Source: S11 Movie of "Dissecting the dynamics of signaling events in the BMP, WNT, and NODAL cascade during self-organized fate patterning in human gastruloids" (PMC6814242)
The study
The authors grow human embryonic stem cells as disc-shaped micropatterned colonies, treat them with BMP4 so that they form radial patterns of cell fates, and follow BMP, WNT and NODAL signaling in space and time, with and without inhibitors.

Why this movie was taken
It is one of a set comparing different times of adding LDN193189 (LDN), a BMP signaling inhibitor. The cells are ESI017 with GFP inserted at the endogenous β-catenin locus, given 50 ng/ml BMP4 at time 0 and 200 nM LDN at 23 h. Grey level is GFP-β-catenin. Only nonmembrane regions are shown, as the readout of WNT signaling; membrane regions are masked out (black lines and patches inside the colony). One colony, 700 µm across, spinning disk confocal, 20X, 5 z-slices. The caption gives 2–46 h after BMP4 (the methods say 3–47 h), one frame every 30 min. No clock or scale bar is printed.

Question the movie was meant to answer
How does nonmembrane β-catenin vary over time and with position in the colony when BMP signaling is inhibited from 23 h?

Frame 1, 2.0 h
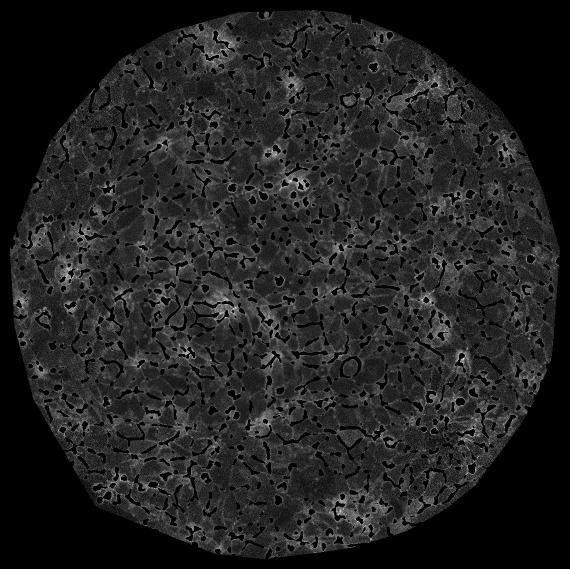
The colony is an epithelial sheet of human pluripotent stem cells in which β-catenin does two jobs. At adherens junctions it links cadherins to actin; this pool is masked out here. In the cytoplasm and nucleus, a GSK3-containing destruction complex normally keeps it scarce, until WNT ligands block that complex and β-catenin accumulates to drive target genes with TCF/LEF. In this system, earlier work shows that BMP4 induces WNT, which in turn induces NODAL, and that cells at the colony edge respond to BMP most persistently. LDN blocks the kinase activity of BMP type I receptors, so adding it at 23 h asks whether WNT signaling, once started, still needs BMP.

Two hours after BMP4, the cells show little sign of a WNT response: nonmembrane GFP-β-catenin is low from centre to edge, with no ring or gradient, and many cells have dim, rounded interiors that are probably nuclei. This fits active β-catenin destruction, before BMP-induced WNT ligand has had time to build up. Scattered brighter clusters surround dense junction fragments, so they probably reflect crowded cells and junctional signal that escaped the mask more than local WNT activation. Thin cell outlines also remain, so the baseline includes some membrane β-catenin.

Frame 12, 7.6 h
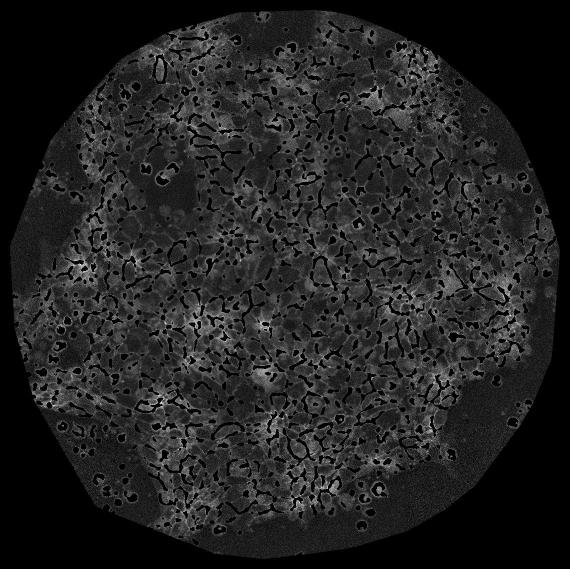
The colony is pulling in from its margin while still showing no clear WNT response. The sheet first parts from the lower-right edge by about 3 h, behind a long, taut junction line. More gaps then open around the rim, and from 5.5 h a hole widens inside the upper-left part. The bared areas lack cell outlines but hold isolated rounded cells, probably poorly attached or dying, and a thin strand that may be a retraction fibre. Actomyosin tension, passed from cell to cell through cadherin and β-catenin, probably overcomes adhesion to the micropattern; its trigger is not visible here.

The remaining cells pack more tightly, and GFP-β-catenin brightens in patches, many with cell outlines radiating from junction fragments. That supports the earlier reading of crowding and unmasked junctional signal, though slight early stabilisation cannot be excluded. No ring has formed, and cell-free gaps would now lower any edge average without a fall in WNT signaling.

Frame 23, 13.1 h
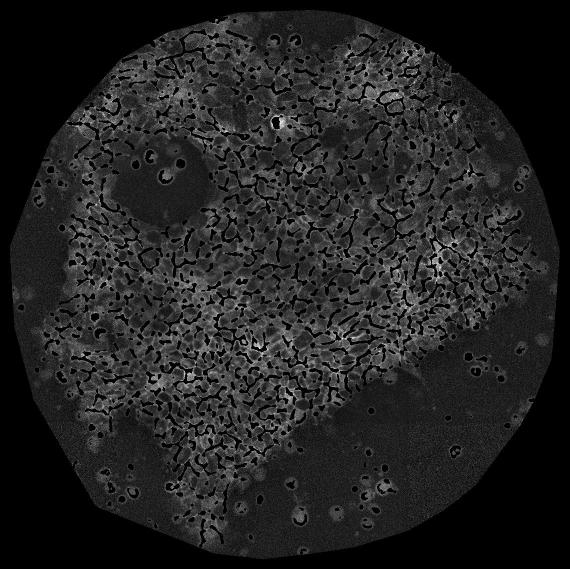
The epithelium keeps contracting as a connected sheet, still without a patterned WNT response, and covers only about three quarters of the micropattern by 13 h. Its lower-right margin retreats fastest between about 9 and 10.5 h, smoothing from a ragged outline into a long, nearly straight edge, then moves inward more slowly. Part of that jump may be a pause in imaging, because the image also shifts abruptly near 10 h in the sister colonies filmed for other LDN times. Smoothing suggests that tension is shared along the margin, probably by actomyosin coupled through cadherin–catenin junctions, while a narrowing tongue of cells still holds at the bottom. Rounded cells remain on the bared substrate. The internal hole stays small until about 11 h, then opens into a rounded gap by 13 h, as expected if tissue pulls away on all sides. LDN is not yet present, so it cannot be the cause. The sister colony given LDN from time 0 retracts too, so BMP receptor activity is not needed for it.

Cells in the lower half now look smaller and more tightly packed, and nonmembrane GFP-β-catenin is modestly brighter there than in the looser upper centre. Crowding and residual junctional signal probably explain much of this, though some early WNT-driven stabilisation is possible. No ring is evident.

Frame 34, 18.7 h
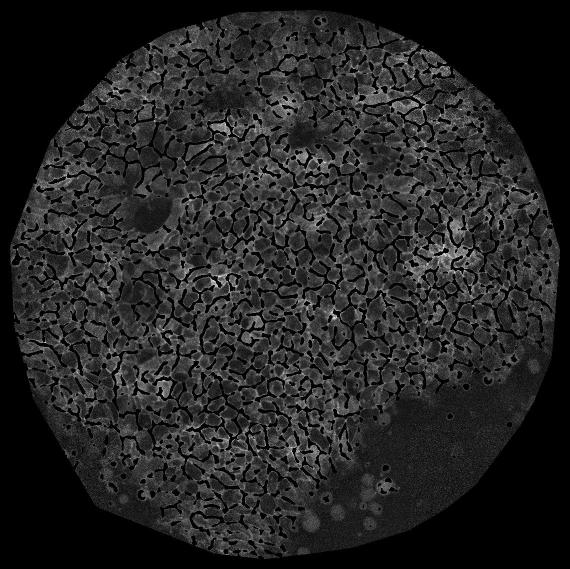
The epithelium has reversed from contraction to spreading and now covers more than nine tenths of the micropattern. The left margin reaches the pattern edge by about 16 h and the tongue at the bottom broadens. A gap at the upper right still opens until about 15 h, then closes by 18.7 h. The lower-right margin advances more slowly, leaving one large bare area, and the internal hole shrinks to a small round remnant. Meanwhile small new dark gaps open in the upper part of the sheet from about 15–17 h, so local tension has not vanished everywhere. Cell interiors look larger and masked junctions trace longer outlines, so flattening and crawling, probably with relaxed actomyosin tension, explain this better than division alone in under six hours. BMP signaling probably helps: a sister colony given LDN from time 0 keeps retracting until about 20 h and spreads much later, though that is one colony. LDN cannot contribute here, since it is still absent.

As cells loosen, the lower half loses its extra brightness and falls slightly below the upper half in nonmembrane GFP-β-catenin, supporting crowding and junctional signal as its source. A bright patch persists on the right, but no ring has formed, so a patterned WNT response is still not evident.

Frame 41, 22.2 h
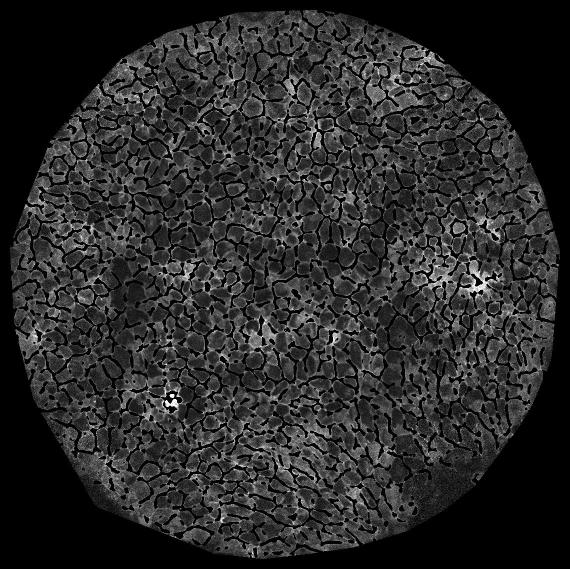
The epithelium nearly finishes recovering the micropattern, close to the time LDN is added. The internal hole seals by about 19.7 h and the small upper gaps close by 21.2 h. The lagging lower-right margin also advances, fastest between about 20 and 21 h, leaving only a small bare corner. Obliquely elongated cells behind it suggest collective crawling and stretching toward free space. The rounded cells that lay there are mostly gone from view, overrun or displaced.

Nonmembrane GFP-β-catenin still shows no radial pattern: averaged around the colony, the outer zone and the centre are almost equal, although patches on the right, at the top and at the newly covered bottom are modestly brighter. The tissue brightens and its outlines sharpen abruptly near 21 h, but so do the sister colonies, including one in which BMP was blocked from time 0. That step therefore probably reflects refocusing or handling of the dish, perhaps for the drug addition itself, and not WNT-driven stabilisation. The bright right-hand patch shifts toward the rim and contains small cells converging on dense junctions, so local constriction and unmasked junctional signal remain likely there. An intense compact cluster at lower left is probably rounding or dying cells. This is the baseline around the time of LDN addition, before any ring.

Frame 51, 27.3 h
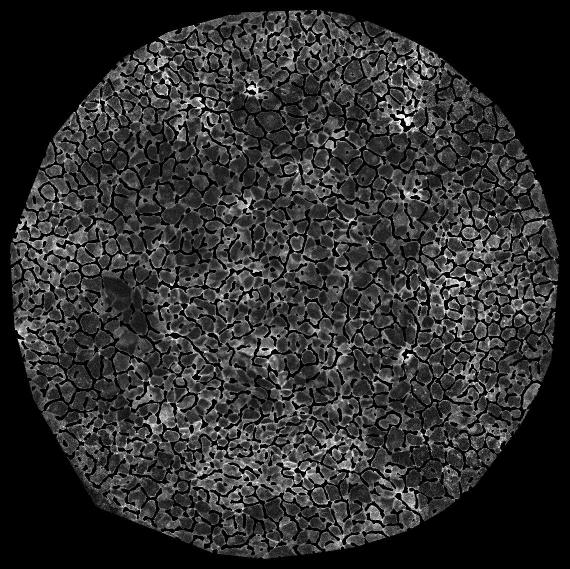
The epithelium completes its recovery of the micropattern, and in the first four hours after LDN, nonmembrane GFP-β-catenin does not fall but rises about a tenth across the colony. The last bare corner at the lower right fills by about 24.8 h, so spreading continues through LDN addition. Cells near the bottom and upper right, stretched at 22.2 h, are now rounder or more polygonal, as expected once no free space remains.

The right flank and the bottom brighten most, but the centre rises about as much as the outer zone on average, so there is still almost no radial gradient. This fits WNT ligand already made under BMP still protecting β-catenin after its upstream cue is blocked, but the small, packed cells in the bright areas keep crowding plausible, and the level is no higher than a BMP-blocked sister colony reaches in its crowded centre. In the sister colony without LDN, a faint ring is already visible at this time, well inside a dim rim; none is clear here.

The right-hand patch loses its intense focus and broadens toward the rim. Short-lived foci with converging outlines appear elsewhere, probably local constrictions or extrusions. A dim patch of large, sparsely outlined cells persists on the left.

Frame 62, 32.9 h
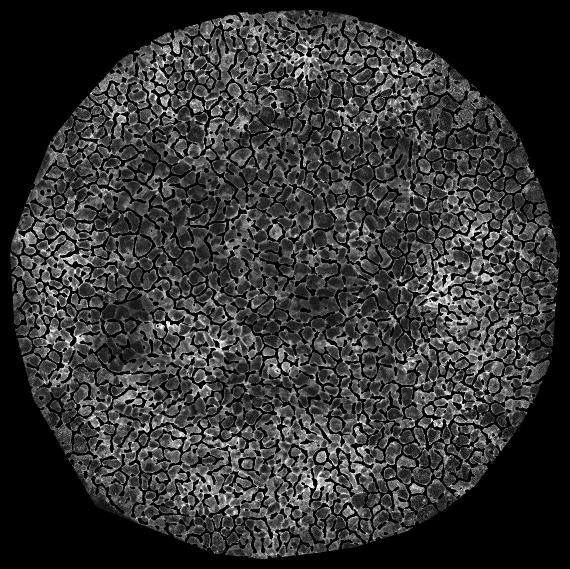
Nonmembrane GFP-β-catenin is now organising into a broad, uneven outer ring around a dimmer centre, almost 10 h after LDN. Over this interval the left flank brightens to join the right and bottom, much of the upper margin brightens too, and the centre and upper-left interior stay dim. This is the clearest radial pattern so far. It suggests that WNT signaling, once started, can keep protecting β-catenin without ongoing BMP receptor activity, probably because WNT ligands persist or sustain their own expression. Residual BMP activity cannot be excluded here.

Bright cells are still often small and packed, so crowding and unmasked junctional signal contribute. The ring is also incomplete: large cells at the upper right remain dim, and the lower right lags despite modest brightening. No clear inward advance is visible yet.

In the dim left patch, junctions now outline more cells, suggesting that the epithelium there is rebuilding contacts. Foci with converging outlines still come and go within hours, consistent with local constriction rather than signaling.

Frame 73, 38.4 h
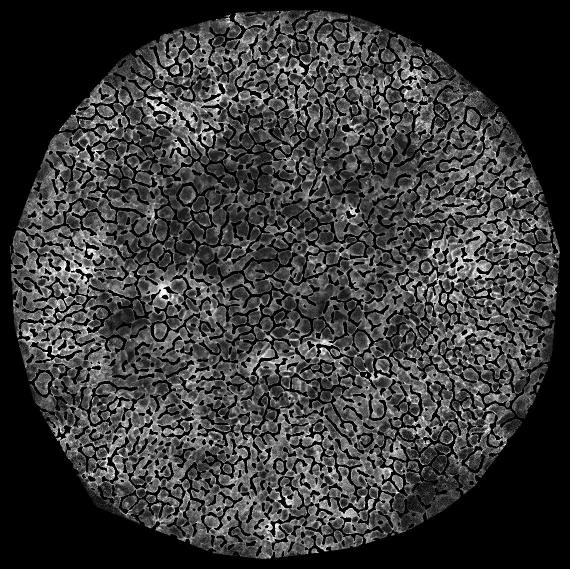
The outer ring of nonmembrane GFP-β-catenin becomes more continuous, more than 15 h after LDN, but its crest stays about 70–90 µm from the colony edge. Its inner border shifts unevenly inward: brighter cells extend from the right and lower margins, while the upper-central interior stays dim. The upper right, dim at 32.9 h, now joins the ring. The ring is about as bright as in the sister colony without LDN and well above the one given LDN from time 0, so a WNT response that early BMP made possible seems able to grow after the receptors are blocked.

Its position differs, though. Without LDN, brightness at this age already fills the interior, behind a rim of large, dim cells; here the centre lags and the rim is bright. Continued BMP may therefore shape the rim and help the response reach the centre. Other work agrees: LDN after 24 h displaces TBXT, a primitive-streak marker, outward, and the amnion-like edge fate needs BMP past 24 h (PMC9106331). Cell movement and crowding could also shift the border.

In the ring, masked junctions look shorter and more broken around small cells, perhaps reflecting junction remodelling or early loss of epithelial order; a mesodermal transition is only a guess. The lower-right patch remains dim, so the response is not uniform around the rim. Upper-left foci arise around 34 h and keep changing shape, with a few bright rounded cells, probably local constriction or extrusion.

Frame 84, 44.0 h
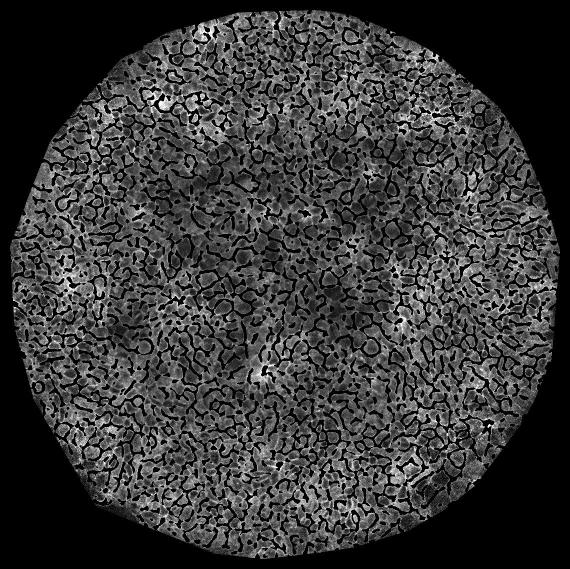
The WNT-like pattern has stopped growing and holds nearly steady: the brightest flanks of the ring dim by a few per cent and the core dims about as much, so the radial difference in nonmembrane GFP-β-catenin is hardly changed 21 h after LDN. Around the ring the differences even out, because the right, left, top and bottom lose a little while the lagging lower right gains, and the outermost cells stay bright. The dim core breaks into smaller patches, but no front crosses the colony and the ring's crest stays about 70 µm from the edge. The lower-central tissue dims, which argues further against an inward advance. In the sister colony without LDN, the interior is brighter than the outer band by now, so the response here seems confined to the outer zone, perhaps because sustained BMP is needed for it to reach the centre.

Foci with converging outlines now arise in more of the interior, especially around 41–42 h, and most change within about an hour. That is probably too local and brief for a WNT wave, and fits constriction or extrusion better. At the lower right, small bright cells encroach on the dim patch, which narrows toward the rim, perhaps through cell rearrangement or delayed WNT activation.

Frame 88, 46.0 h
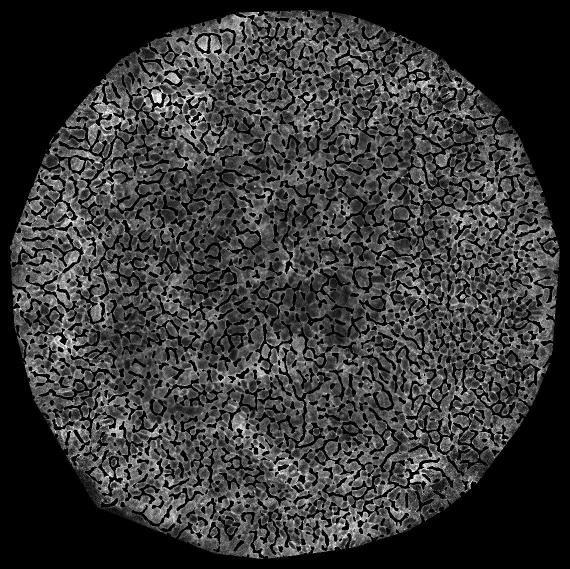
The outer zone loses some of its nonmembrane GFP-β-catenin unevenly: the right flank dims gradually, while the left flank, upper left and parts of the bottom stay brighter than the core. The right-hand cells remain small and closely packed as they dim, so crowding alone cannot explain how bright they were. Renewed β-catenin destruction as local WNT signaling weakens is one explanation, though thickness or focus changes could contribute. The central interior stays relatively dim but poorly bounded, with no inward-moving front, and the colony edge remains as bright as the ring.

The lower-central focus changes into a bright, compact cell by 45 h and fades by 45.5 h; other central foci come and go as quickly, supporting constriction or extrusion. The lower-right dim patch shrinks further.

At 46 h, 23 h after LDN, an asymmetric radial difference survives, only slightly weakened. The sister colony without LDN ends the opposite way round, with a bright interior and a dim rim of large cells, while the one blocked from time 0 keeps only a faint, low outer excess. Early BMP therefore seems enough to raise outer β-catenin for many hours, and later BMP probably lets the pattern move inward and the rim differentiate; one colony per condition cannot prove this.

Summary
Β-catenin links cadherins to actin at junctions, while its nonmembrane pool is destroyed unless WNT blocks the destruction complex. BMP4 is known to induce WNT in these colonies. At 2 h, nonmembrane GFP-β-catenin is low from centre to edge. From about 3 to 13 h, the epithelium retracts from its margin and opens an internal hole, probably through actomyosin tension. Brightening then follows crowding more than position. The sheet respreads from about 13–16 h, with some gaps closing later, and covers the pattern by 24.8 h, soon after LDN arrives at 23 h.

By 27.3 h the whole colony is slightly brighter, with almost no radial gradient. A broad, uneven ring emerges by 32.9 h, cresting 70–90 µm from the edge, and is more continuous at 38.4 h, with its inner border shifted slightly and unevenly inward. It then stalls: by 46 h the right flank has dimmed a little, but the outer zone remains brighter than the core. WNT signaling probably sustains itself for many hours without BMP receptor activity, but does not clearly invade the centre.

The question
After LDN at 23 h, nonmembrane β-catenin does not collapse. It rises mainly in the outer zone from about 28 to 38 h, then holds nearly steady with slight, uneven dimming to 46 h. The centre stays relatively dim, and no clean front reaches it. The frames at 2.0, 27.3, 38.4 and 46.0 h show this sequence.

Sister movies sharpen the answer. Without LDN, a ring forms farther in, fills the interior by about 38 h and leaves a dim rim of large cells. With LDN from time 0, no ring forms by 33 h and only a faint outer excess appears later. So early BMP seems enough to start and maintain the rise, while BMP after 23 h probably helps it move inward and shapes the rim. Other work found that LDN after 24 h displaces TBXT outward (PMC9106331). The answer stays partial: there is one colony per condition, and BMP activity is not seen. Early retraction (13.1 h), crowding and unmasked junctional signal confound intensity, as does a brightness step near 21 h shared by the sister colonies. A colony given IWP2, which blocks WNT secretion, from 15 h also brightens in its interior, so this readout is not purely new WNT.

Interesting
1. The colony retracts and respreads before LDN. This is certain; its cause is not. Retraction does not need BMP signaling, since a sister colony blocked from time 0 retracts further, but it respreads only by about 37 h, so BMP probably speeds recovery. Traction-force imaging with and without BMP4, plus ROCK inhibition or a different matrix coating, would test contractility against weak adhesion.

2. The lower-right region, among the last recovered, stays dim past 38 h and narrows only late. The delay is clear, but linking it to recolonisation is a guess: arriving cells may have missed early edge signals, or may simply be flatter. Cell tracking with a TCF/LEF reporter, and deliberately made gaps, would test this.

3. Bright foci with converging cell outlines come and go within hours, some ending in compact cells. The foci are clear; constriction or extrusion is probable. High-resolution three-dimensional imaging of myosin, membranes and active caspase-3 would distinguish apical constriction, live extrusion and apoptosis, and show whether nuclear β-catenin changes.

